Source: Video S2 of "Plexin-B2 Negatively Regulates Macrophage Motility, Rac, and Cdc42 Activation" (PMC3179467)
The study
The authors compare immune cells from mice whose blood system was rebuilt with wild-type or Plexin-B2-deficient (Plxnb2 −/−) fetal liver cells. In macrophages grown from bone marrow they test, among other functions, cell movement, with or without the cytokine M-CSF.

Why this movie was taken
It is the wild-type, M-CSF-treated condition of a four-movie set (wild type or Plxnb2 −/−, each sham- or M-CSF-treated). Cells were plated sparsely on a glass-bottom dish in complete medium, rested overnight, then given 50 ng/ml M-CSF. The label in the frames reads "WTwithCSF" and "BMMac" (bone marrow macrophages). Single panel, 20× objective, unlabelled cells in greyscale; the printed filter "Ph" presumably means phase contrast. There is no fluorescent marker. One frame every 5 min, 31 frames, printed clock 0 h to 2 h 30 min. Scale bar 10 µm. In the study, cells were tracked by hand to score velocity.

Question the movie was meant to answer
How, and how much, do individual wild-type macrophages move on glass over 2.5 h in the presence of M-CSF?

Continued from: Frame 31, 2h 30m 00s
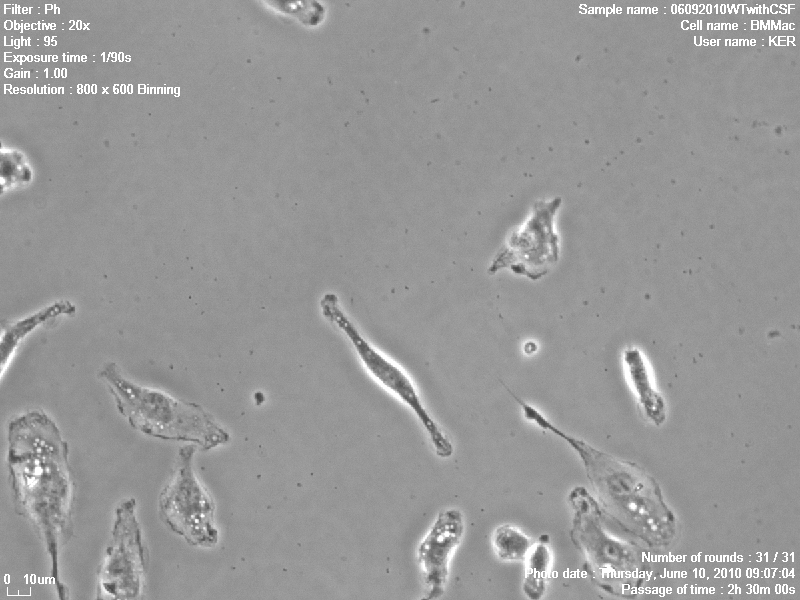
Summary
These wild-type macrophages crawl by pushing out a ruffled lamella, probably by Rac-driven actin assembly, and pulling in a rear that stays glued until, probably, myosin tension breaks its adhesions. The two halves are loosely coupled. The upper-right cell ran ahead of a fixed tail by 30 min, and the tail's thick end snapped in about 30 µm between 1h00 and 1h15 as its long tether was lost. Fronts are also unstable: the long central cell repeatedly re-spread and tapered its ends, and the small cell on the right swapped front and rear several times, so both protruded far more than they travelled. One macrophage rounded at 40 min and had furrowed by 55 min; by 2h30 one daughter had stretched into a narrow two-ended cell and the other was still compact. Another advanced onto a neighbour at 40 min, probably slid past it by 1h15, and retracted its tail in steps from 1h40. The two disengaged at 2h15, and the freed neighbour then moved off as a whole cell. Bright vesicles, plausibly macropinosomes, came and went throughout.

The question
Partly answered. The manner is clear: lamellipodial crawling with a broad front, a delayed rear and frequent reversals, and no shared direction across the field. The amount varies widely. Net nuclear or body displacement over 2.5 h was under 5 µm for the small cell, about 12, 18 and 35 µm for the three lower-left cells, 43 µm for the long central cell, 75 µm for the fan-shaped partner and 95 µm for the overlapping cell. Sampled every 15 min, these seven moved at 0.24–1.0 µm/min (mean about 0.6), close to the 0.71 µm/min reported for wild-type bone marrow macrophages in M-CSF [PMC3562318]. The upper-right and far-right cells each advanced roughly 35–40 µm by 0h30, then left the field, so the fastest are undercounted. Sparse sampling shortens the paths of reversing cells.

The wild-type sham movie ends 27 min before this one and evidently shows the same field, so the same seven cells can be compared. Their mean speed was about 0.5 µm/min in sham and 0.6 with M-CSF, a difference too small to separate from cell-to-cell variation. Median net displacement was larger with M-CSF (about 35 against 11 µm), mostly because two cells that had doubled back in sham kept going, and countable bright vesicles were roughly twice as dense. That hints at persistence and macropinocytosis rather than speed, but it is one field, always sham first. M-CSF-starved macrophages ruffle within a minute and finish spreading in about five [PMC5483887], so the acute response may have been over before the first frame.

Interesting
1. *Slow respreading after division.* Ninety-five minutes after the furrow, one daughter is a narrow spindle with a small foot and the other is still compact. In the sham movie a daughter had broad lamellae about an hour after division. Adhesion or Rac reactivation may be delayed, or a midbody may still link the sisters. Division is certain; the delay rests on one example in each condition. Test: image more divisions with tubulin and paxillin markers, with and without M-CSF.

2. *Crossing without retreat.* A lamella keeps advancing after contact and apparently passes its neighbour (40 min to 2h15), suggesting weak contact inhibition. I am moderately sure of the passage, but not whether it went over or under. Overlapping cells also appear in the sham movie and in the M-CSF-treated Plxnb2 −/− movie, so overlap as such needs neither M-CSF nor Plexin-B2; its frequency and outcome might. Test: membrane labels and confocal sections, scoring many collisions in both genotypes, since semaphorin–plexin signalling could act at contacts.

3. *End-to-end polarity switching.* Two elongated cells swap dominance along one fixed axis, often within 5–15 min, as if the ends compete for shared actin regulators or membrane tension. The switching is clear; the mechanism is a guess. Test: Rac and Rho biosensors at 10–20 s intervals, with ROCK inhibition or local Rac photoactivation at one end.

